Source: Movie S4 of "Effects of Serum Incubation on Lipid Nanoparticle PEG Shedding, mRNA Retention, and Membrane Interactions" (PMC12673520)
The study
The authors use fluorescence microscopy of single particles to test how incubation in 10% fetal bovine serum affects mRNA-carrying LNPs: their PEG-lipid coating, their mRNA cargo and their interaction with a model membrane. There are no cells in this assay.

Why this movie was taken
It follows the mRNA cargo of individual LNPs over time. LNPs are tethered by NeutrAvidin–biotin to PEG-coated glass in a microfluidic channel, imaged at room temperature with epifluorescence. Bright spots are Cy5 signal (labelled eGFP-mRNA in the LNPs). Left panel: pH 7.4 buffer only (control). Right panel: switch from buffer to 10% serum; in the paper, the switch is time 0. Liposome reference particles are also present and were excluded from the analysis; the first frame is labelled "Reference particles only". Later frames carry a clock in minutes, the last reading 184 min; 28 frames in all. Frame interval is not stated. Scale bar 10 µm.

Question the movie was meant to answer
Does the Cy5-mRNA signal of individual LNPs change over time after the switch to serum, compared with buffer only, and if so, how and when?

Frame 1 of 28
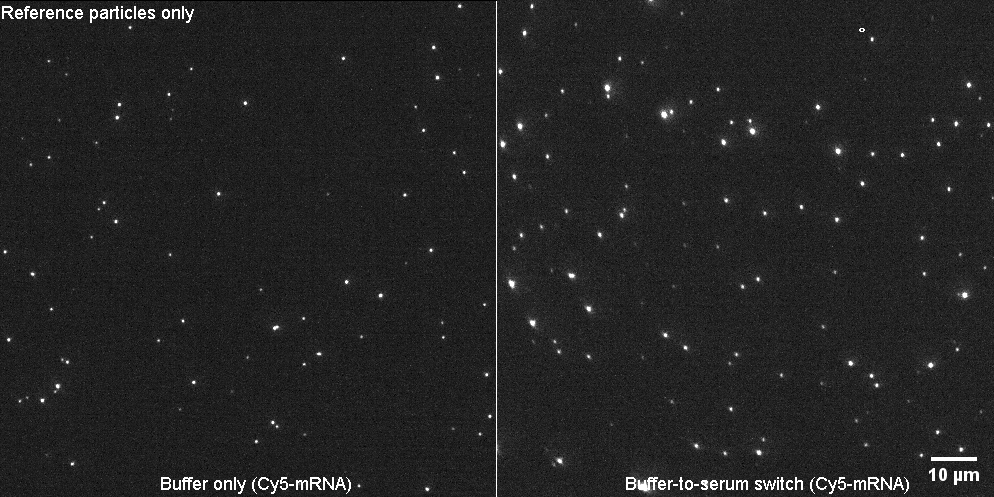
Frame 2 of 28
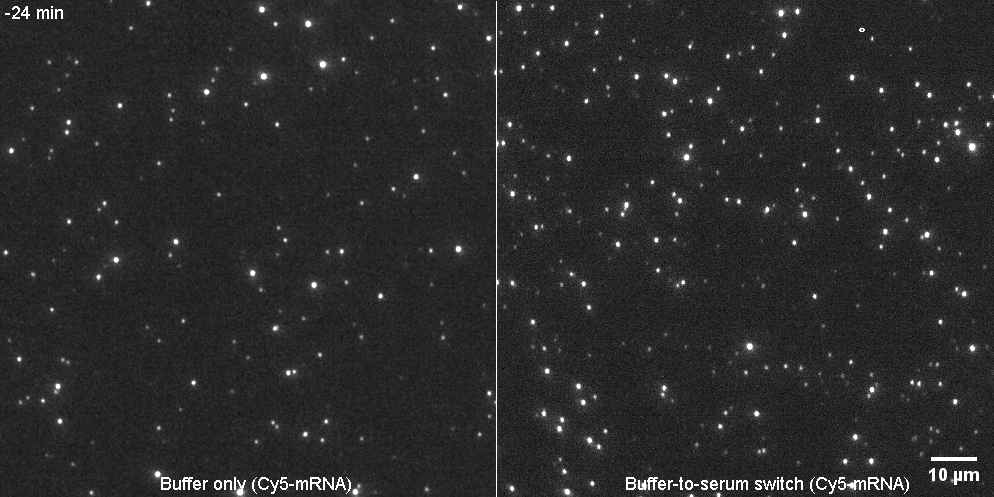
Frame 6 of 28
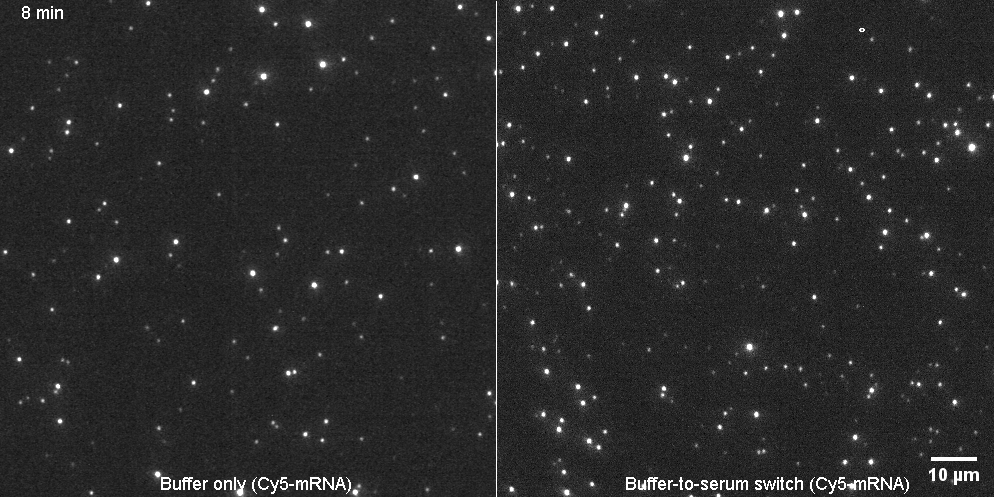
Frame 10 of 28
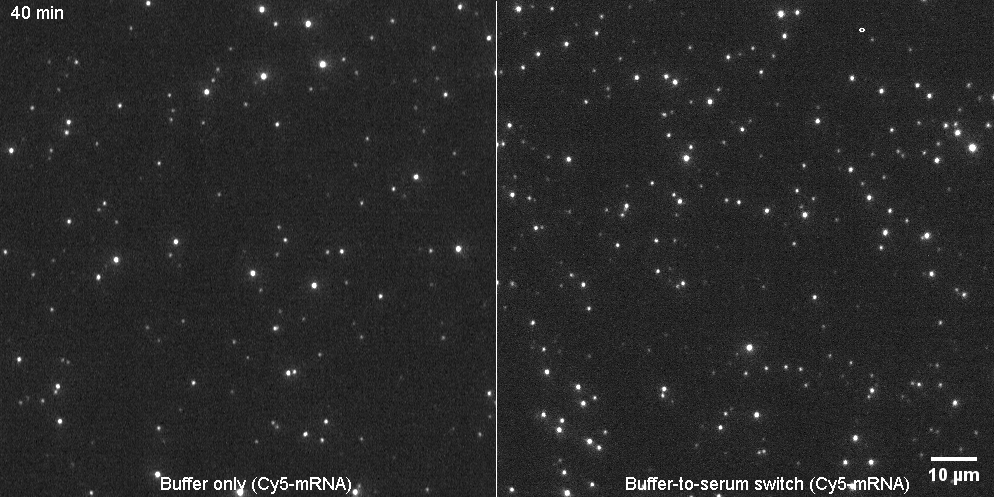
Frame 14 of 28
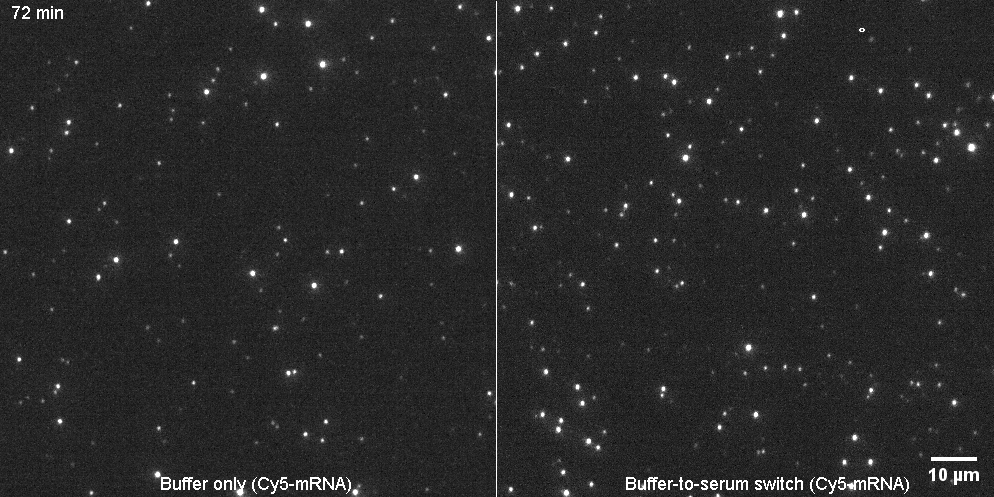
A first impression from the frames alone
Individual LNPs lose part of their Cy5-mRNA in asynchronous, step-like drops and then hold a stable remnant. In the frames, one LNP near the middle dims by 16 min and a second keeps its signal to 16 min, then dims by 24 min. Both stay in place at their new level to 184 min. Per the earlier notes, about 40% of serum LNPs are down by more than a quarter at 40 min against none in buffer, many within one 8 min interval. Uniform diffusion out of the core or bleaching would give smooth decline in all particles. Discrete partial loss suggests that each particle has a failure event emptying one pool of mRNA and leaving another protected; this mechanism is inference. Nuclease cutting after exposure would look the same.

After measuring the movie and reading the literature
Serum makes single nanoparticles drop mRNA abruptly
After serum is added, 14 of 52 measurable mRNA-carrying lipid particles lost a large part of their labelled mRNA signal within one 8-minute frame gap (1 of 37 in buffer), at different times, and almost all kept a dimmer remnant that went on fading; the source paper already reports and plots such releases.

Lipid nanoparticles carrying mRNA meet serum proteins as soon as they enter the body. This movie asks whether that contact makes them lose cargo. The first reader proposed that single particles drop part of their mRNA in steps, each at its own time, and then hold a stable remnant.

Two parts do not hold as written. The remnant is not stable: in 13 stepped particles it faded 13.9% per hour against 4.5% in buffer, and 10 of 13 faded faster than the fastest tenth of buffer particles, although from 80 min on the intervals overlap. And a true step is not resolved: at 8 min sampling, a delayed decline over about 4-16 min is often scored as a step too.

The rest is real. Among isolated, mostly unsaturated particles, 0 of 37 in buffer but 52% of 52 in serum were below 75% of baseline at 32-48 min. An abrupt drop followed serum in 14 of 52, against 1 of 37 in buffer. A looser cut gave 41 drops and 2 rises in 95 serum particles, 3 and 3 in 51 buffer ones. Of 40 losing particles, 19 preferred a step (one placed before serum), 6 a smooth curve, 15 were undecided. Smooth loss starting at the switch never produced an abrupt drop at 16 min or later in 1200 simulations; 11 of the 14 real ones lie there. Times were unrelated to position. Two particles match the reader's pair.

Drift was negligible, and reference liposomes faded alike in both panels with few drops. In the PEG movie of the same particles, 11 showed no mean extra PEG loss at the mRNA drop (0.004, CI -0.036 to 0.050; single values up to 0.17). One of the 14 lost both signals and probably detached.

What is seen is Cy5 signal falling. That intact mRNA leaves, what triggers it, and whether there are two pools are untested. Brighter particles kept a larger fraction, as a surface-shell model predicts, but absolute loss did not scale clearly with brightness. Nucleases and dye changes cannot be separated from release here.

The source paper reports this: step-like and gradual loss, 75% step-like, most often at 8 min, single traces and kymograph in Figure 3, and a susceptible 3-12 nm shell. One of its traces also keeps fading after its drop. Nearest other work is abrupt partial mRNA loss on fusion with an acidic membrane. Only the PEG alignment and the remnant rate are left, in few particles of one field. The finding is known, hence the low score.

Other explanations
1. Smooth loss starting at serum in every particle: fits 6 of 40 better, 15 undecided; cannot produce the 11 late abrupt drops (0 of 1200 simulations). <5% as the whole account.
2. Delayed but gradual loss over about 4-16 min per particle: not excluded. It changes the word 'step', not the asynchrony. About 40%.
3. Bleaching, defocus or serum optics: buffer loss about 14%; reference liposomes alike in both panels. <3%.
4. Detachment: one of the 14 abrupt particles lost Cy5 and PEG together at 8 min, and this is the likely cause there. Not in the others as a group, where remnants stay and PEG does not step.
5. Nuclease cutting and escape of labelled fragments: not separable here; about 30% as a contributor.
6. Cy5 dye-environment change without mRNA leaving: not excluded; about 8%.
7. An unresolved neighbour leaving: neighbours within 6.5 px were excluded. One of 11 particles had an extra PEG drop of 0.17, so it may apply to a few.

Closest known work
PMC12673520 (source, opened): same observation, movie and partial-pool idea. Left over here: remnant fade rate against buffer and PEG aligned to each mRNA drop, neither found in what I read.
PMC11363135 (opened, passages): abrupt partial Cy5-mRNA loss with about 30% staying at the site when single LNPs fuse with an acidic model membrane; same partial, abrupt character, different trigger.
PMC9798854 (opened, passages): stepwise LNP collapse on a model membrane with and without serum preincubation, seen as Cy5 intensity increases; different trigger and sign.
PMC11021190 (opened, passages): single-particle mRNA encapsulation; no serum release kinetics in the passages read.

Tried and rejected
First aperture photometry was too noisy: in buffer 73% showed >20% one-interval drops and 64% equal rises; replaced by PSF fits. Link between PEG and mRNA loss per particle: rho 0.41, but none once brightness is removed (partial r -0.11, p=0.44). Position dependence of step times: none. Absolute loss against brightness: log-log slope 0.20, r 0.10, p=0.52, uninformative because bright particles saturate; this does not support the shell model's expected scaling. PEG drops >0.2 in one interval occurred in 20 of 48 serum particles: noise and real fast shedding both contribute, so it was not used, and it means PEG smoothness rests on the aligned average and the paper. The first smooth null capped the rate at 0.05/min; 9 of 40 fitted rates exceed that, so it was rerun uncapped, raising false abrupt drops from 4.9 to 9.8%.

